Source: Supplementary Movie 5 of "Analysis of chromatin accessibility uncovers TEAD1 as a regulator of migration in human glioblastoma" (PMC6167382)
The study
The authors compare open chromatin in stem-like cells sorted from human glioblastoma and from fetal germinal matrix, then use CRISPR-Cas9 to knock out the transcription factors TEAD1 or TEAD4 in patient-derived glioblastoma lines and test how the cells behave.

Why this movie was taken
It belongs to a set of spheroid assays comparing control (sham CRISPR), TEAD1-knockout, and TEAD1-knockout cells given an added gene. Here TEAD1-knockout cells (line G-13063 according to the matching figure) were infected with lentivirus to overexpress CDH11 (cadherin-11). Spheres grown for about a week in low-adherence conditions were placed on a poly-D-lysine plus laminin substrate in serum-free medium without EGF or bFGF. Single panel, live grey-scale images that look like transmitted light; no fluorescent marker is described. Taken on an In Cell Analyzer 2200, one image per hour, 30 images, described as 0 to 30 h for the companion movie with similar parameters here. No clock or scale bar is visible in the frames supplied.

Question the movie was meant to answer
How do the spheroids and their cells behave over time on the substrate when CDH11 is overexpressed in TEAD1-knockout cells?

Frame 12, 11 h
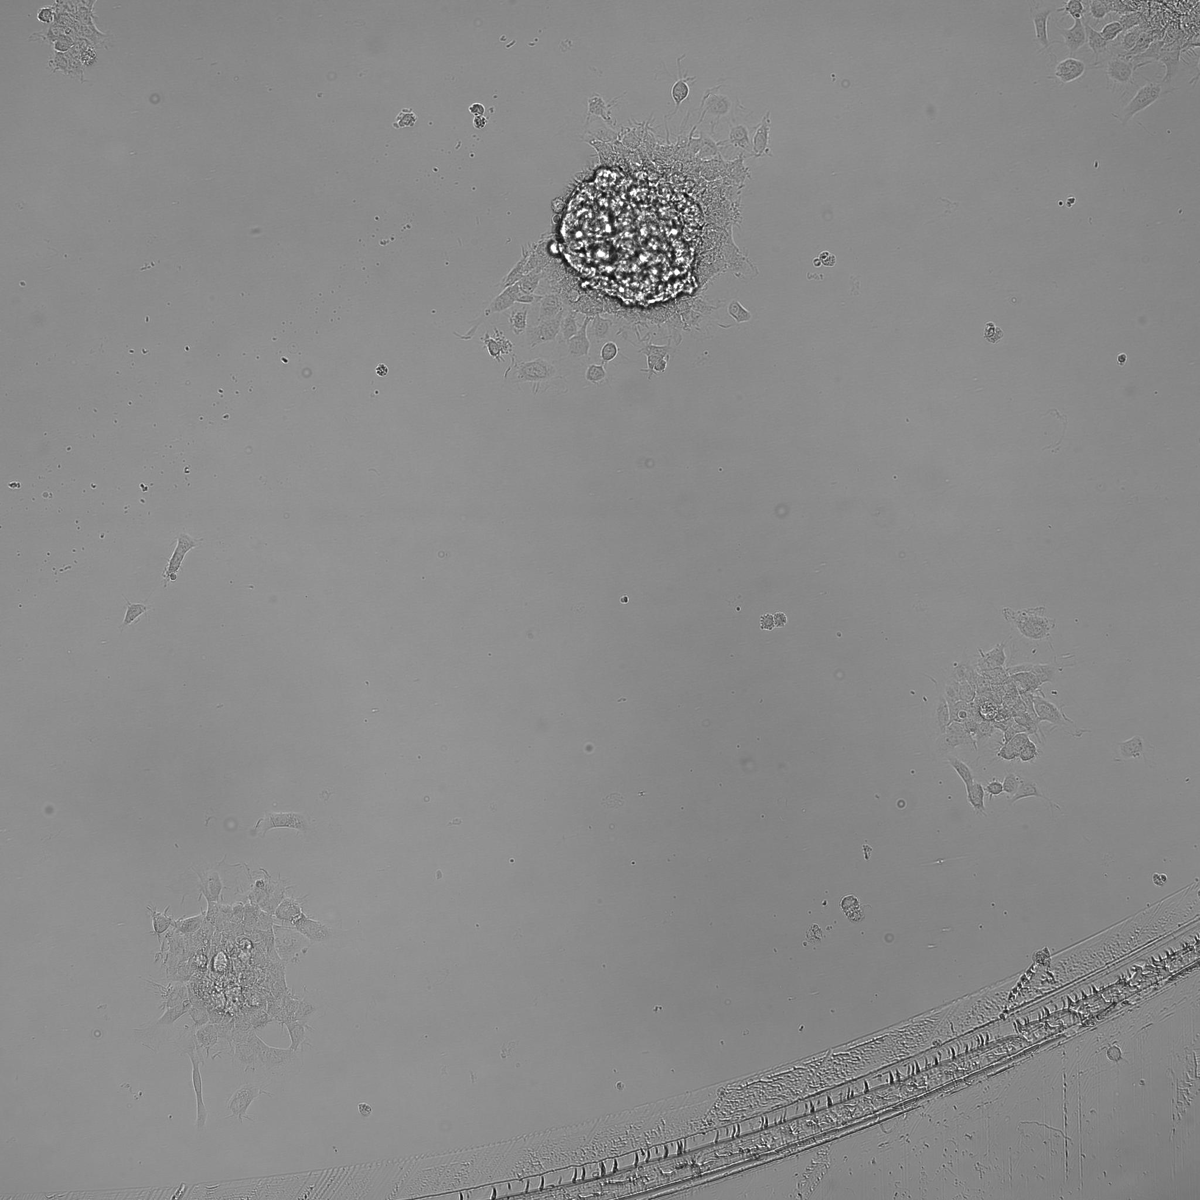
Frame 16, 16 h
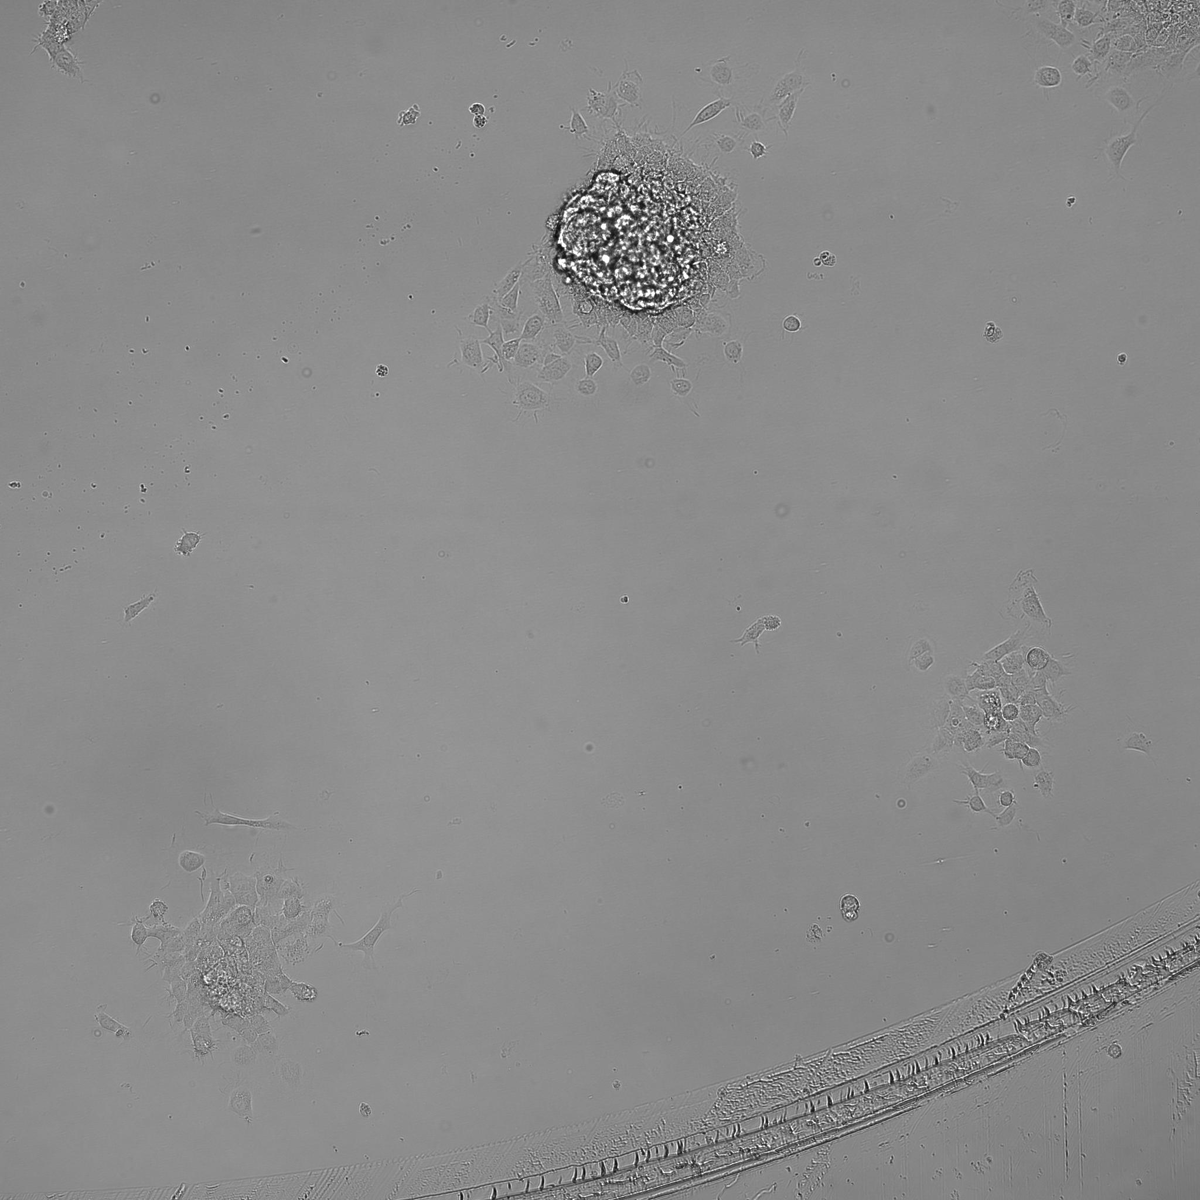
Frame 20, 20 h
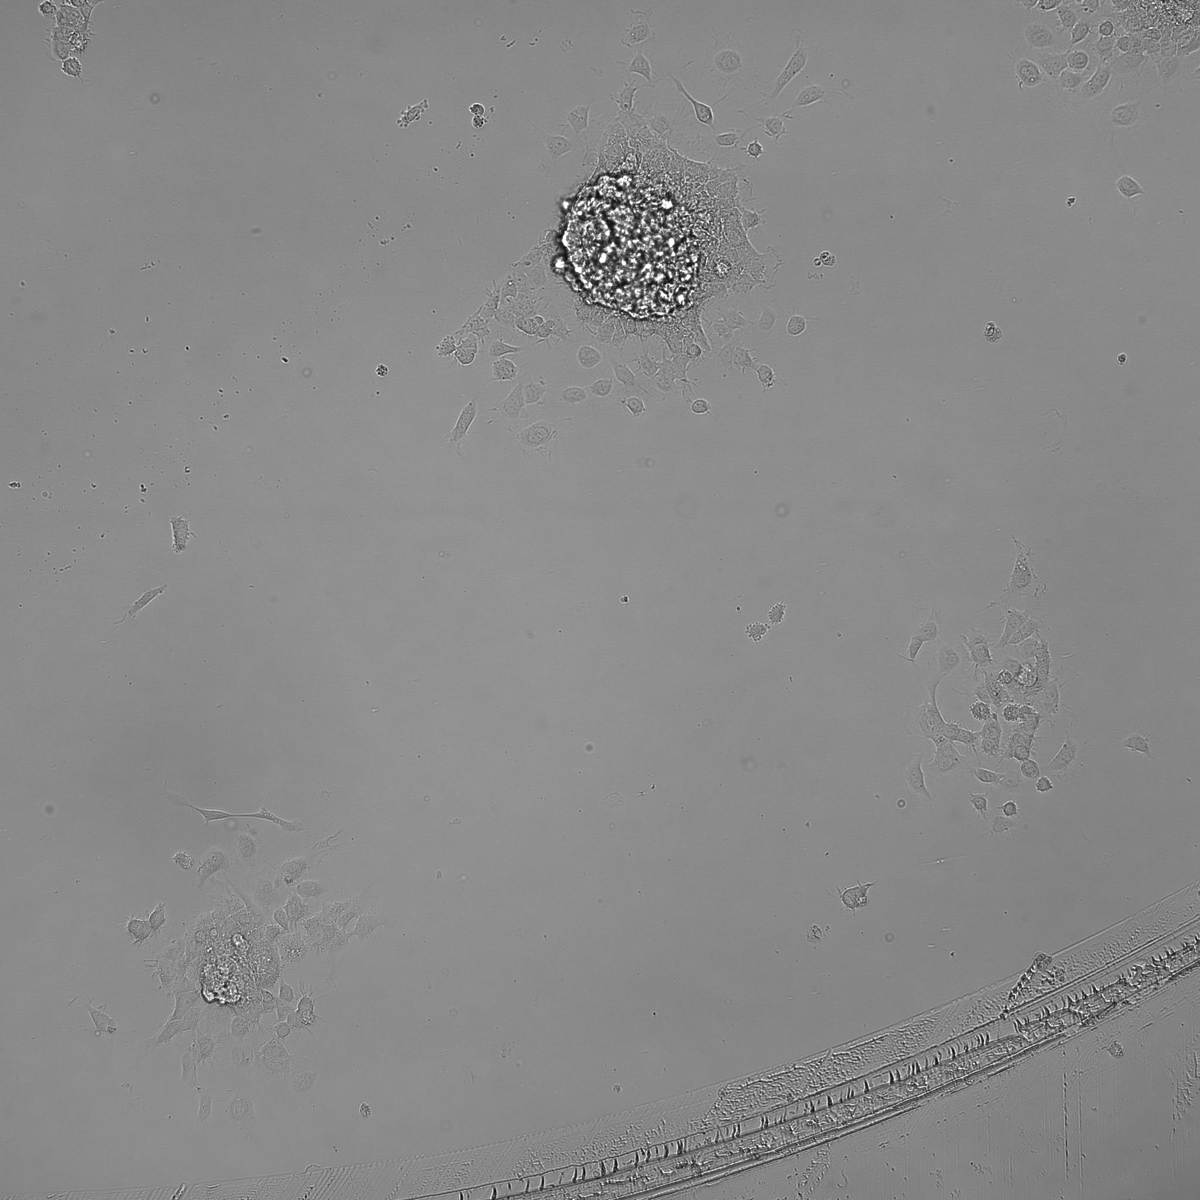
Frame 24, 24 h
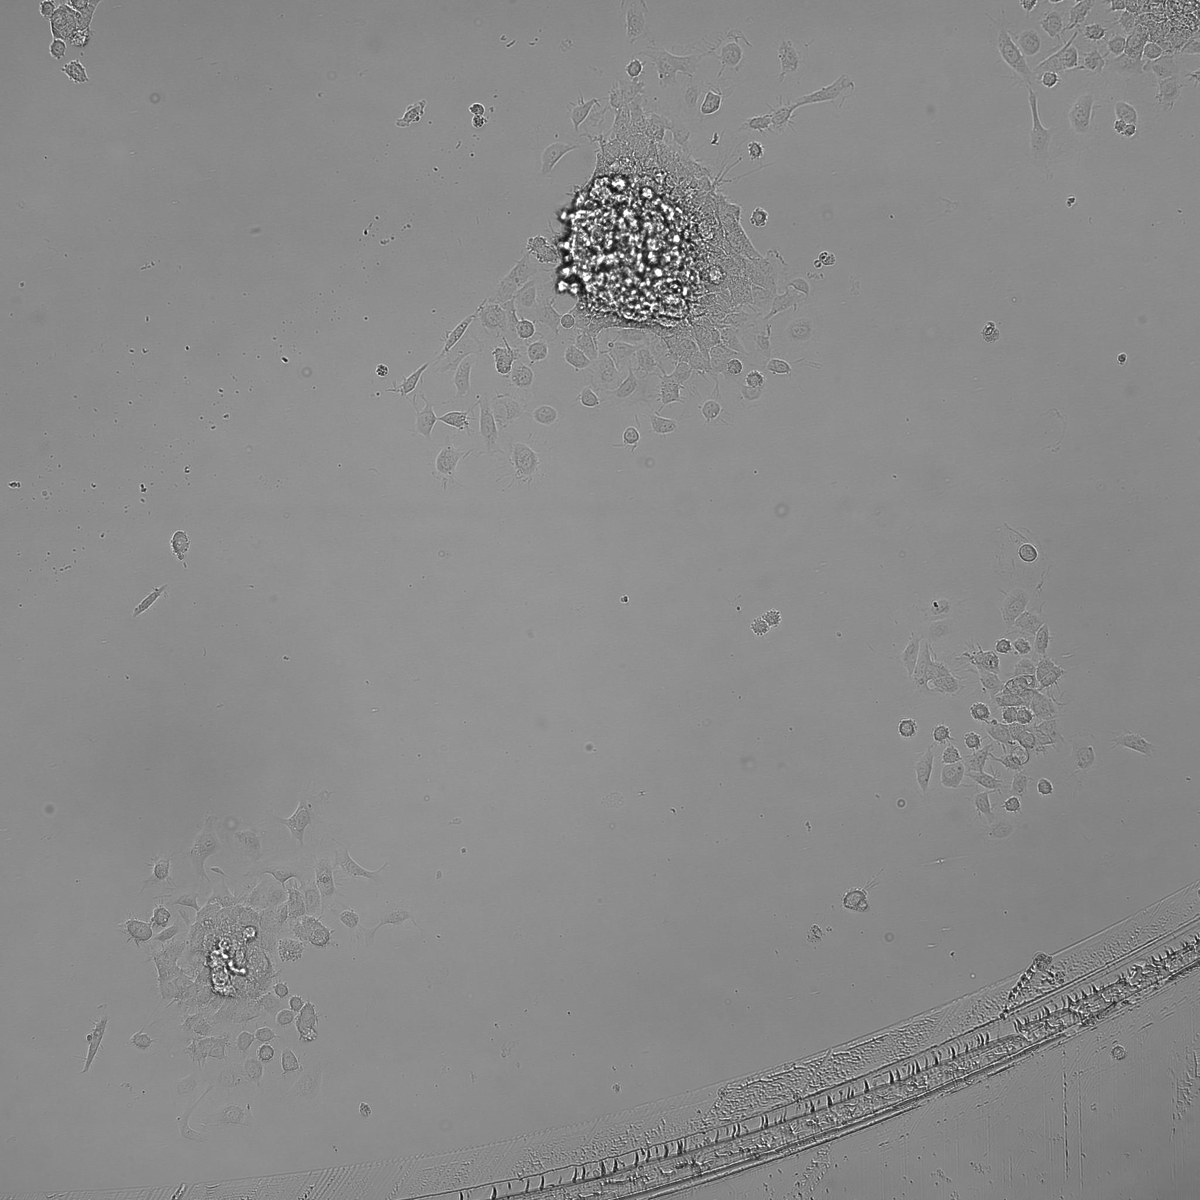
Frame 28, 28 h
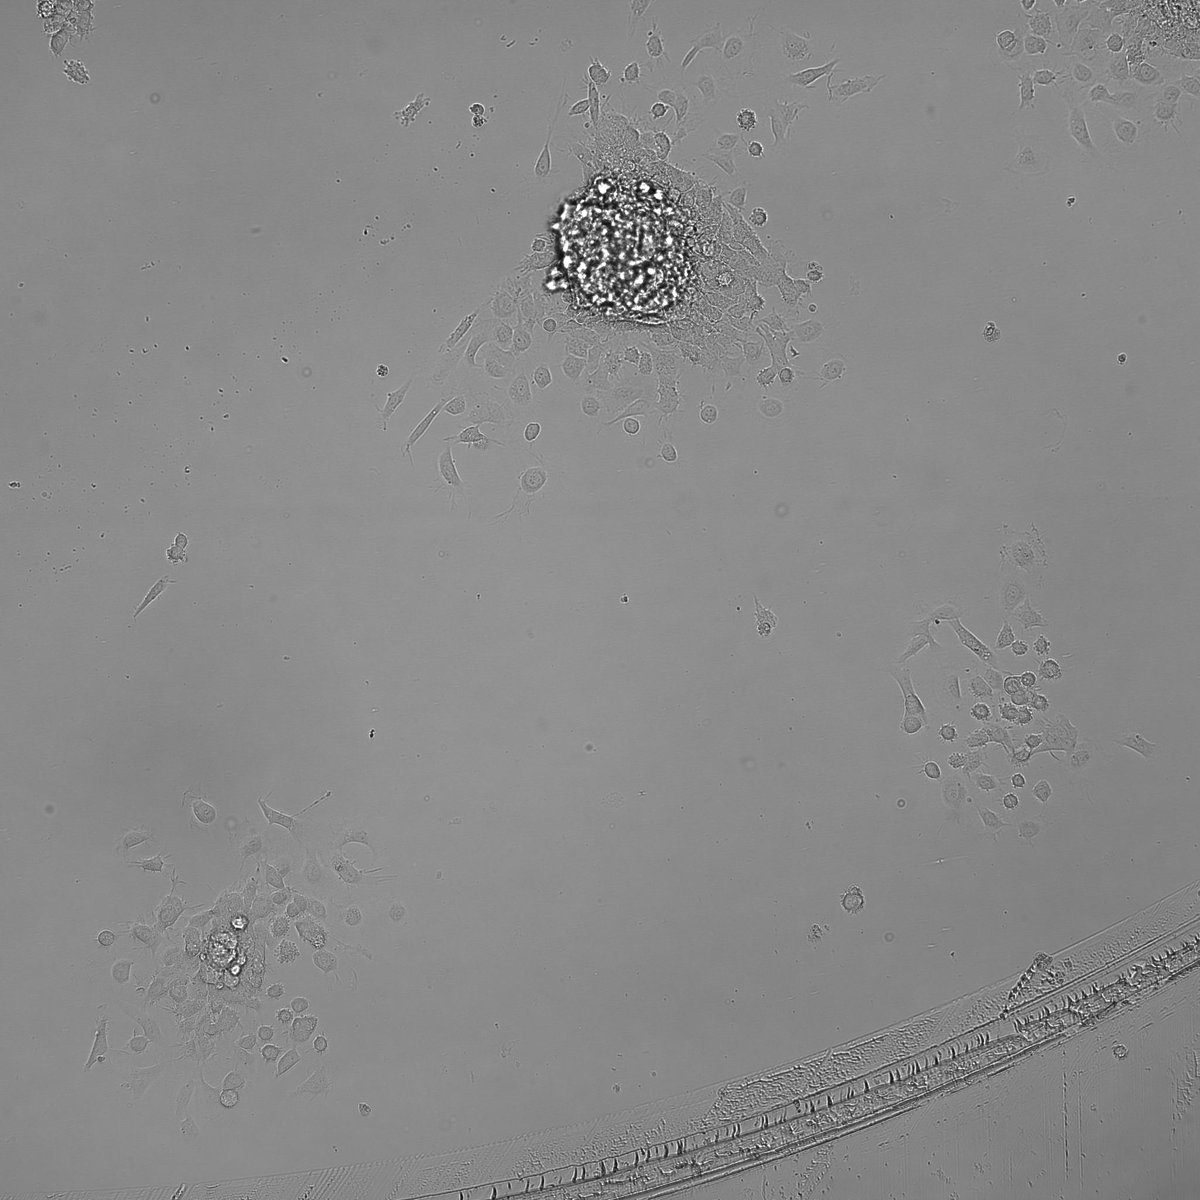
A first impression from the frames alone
Cells with few or no neighbours stay active but almost stationary for the whole recording. Seen: the mitotic cell and its daughters extend forked and very long processes, separate, touch again and overlap, yet end almost on the birthplace. The compact cells beside the ridge and beyond it also keep nearly the same place for 30 h while changing outline. Cells leaving the spheroids travel many cell widths. Inference: protrusion is intact, and what seems missing is sustained front-rear polarity, perhaps because neighbours or secreted factors are missing. Alternatives are a selected weak subpopulation shed at plating, poorer coating near the well edge, or withdrawal of EGF and bFGF hitting sparse cells hardest. The dividing cell is away from the ridge, which weakens the edge explanation for it.

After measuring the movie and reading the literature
Lone cells stay put; many clustered cells do too
Six of six lone or paired glioblastoma cells measured stay close to one spot for the last sixteen hours while most keep changing shape, but cells with close neighbours in a nearby small cluster also stop travelling, so lack of neighbours is not shown to be the reason.

First, what went against the idea. The tests that could show that neighbours are needed, graded density and conditioned medium, cannot be run on a movie. The nearest available test, whether cells that do have neighbours keep travelling, came out against it. In the small cluster on the right, five of nine seeded cells could be tracked reliably in frames 22-30 and moved 1-6 px; the lone cell beside them moved 4 px. The same tracker did find a moving cell at the large spheroid. The other four clustered cells were read only by eye, at about 1-23 px.

What is seen. Six of six isolated or paired cells ended 6-20 px from where they were at frame 14, less than one cell width. Five of six kept active outlines. The central cell divides between frames 11 and 12, and its daughters send out forked processes, part and meet again. The cell beyond the well-edge ridge loses its visible processes midway and is poor evidence of activity. Drift is too small to matter.

One cell is a useful case. It left the right cluster, moved about 78 px in ten hours, then stayed within about 10 px for sixteen hours with processes still working. It was neither feeble nor on bad coating. But cells remaining in its cluster stalled too, so being alone need not be what stopped it.

Six hand-picked edge cells at the large spheroid moved 25-104 px in frames 14-30, more than any isolated cell. Four of these slowed to 11-18 px in the last eight hours. The first reader's contrast therefore holds for this one margin, not for cells from spheroids in general.

In four of four companion movies one small group mostly stayed put, so cadherin-11 is not required. Sham also has counter-examples: cells that travelled about 84 and 93 px.

The best reading is a general fall in net travel with time, with late outward movement mainly at the large spheroid's margin. Its cause is untested, and polarity was not measured.

The source paper measures area and transwell counts; Figs 3 and 7 and Supplementary Figs 5 and 6 show no single-cell tracking. The nearest paper opened already reports that glioblastoma cells leaving spheroids are faster and straighter than single cells. What remains is a modest description.

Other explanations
1. Missing neighbours or secreted factors, the first reader's idea (about 25%). For: 1 emigrant moved next to its cluster and stalled after leaving; edge cells of the large spheroid went further than lone cells (25-104 against 6-20 px, 6 against 6, hand-picked). Against: clustered cells with close neighbours stall as well; lone daughters and groups of three or four have neighbours yet do not disperse. The needed tests, graded density and conditioned medium, cannot be run here.
2. Weak or damaged shed cells (about 10% as the general cause). For: ridge and beyond-ridge cells look compact or blebbed. Against: one lone cell divides, and the emigrant was motile first.
3. Poorer coating near the edge (about 5%). Against: 4 of 6 isolated cells are away from the ridge; cells spread on both sides of a ridge in the TEAD1-rescue movie.
4. Cadherin-11 holding sisters together (about 5%). Against: the daughters separate, and similar groups occur in four other genotypes.
5. Artefact (about 5%): drift excluded by dust and registration; by-eye readings carry several px of error.
Loss of front-rear polarity was not measured.

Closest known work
PMC9424244 (opened by passages), nearest: U87-MG cells leaving spheroids in 3D Matrigel are faster, more persistent and straighter than single cells. Same: less travel when alone. Differs: 3D and a cell line; single cells there still move persistently. 
PMC13606977 (opened by passages): patient-derived cells with similar protrusive activity travel less when protrusive forces cancel. Same: protrusion without travel. Differs: compares fibronectin with laminin, laminin being the better. 
PMC4398973, PMC4509518, PMC2927909, PMC4761371 (abstracts only): contact inhibition of locomotion as a driver of dispersal in other cells. 
Left as new: only the description of stationary but active cells on laminin in this line, including one emigrant that stalls; no new mechanism.

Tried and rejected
Earlier version of this report favoured a neighbour-driven outward bias (about 60%); the right-cluster test went against it and it was lowered. Automated tracks rejected: upper-left pair (36-38 px, 41 px; identity swap) and ridge cell (40.6 px; jump to debris); R8 in a check for disagreement with the eye; R5, R9, R10 and F2 in a check for back error above 10 px. Whole-movie patch matching kept 14 fan tracks in the main movie, some in ridge texture, quartiles 4.9-14.2 px per 5 h, which overlap the lone cells (about 1-9 px); in the other movies static texture dominated. Not used for the claim, but it does not show a clean separation either. No p value: few, hand-chosen cells.

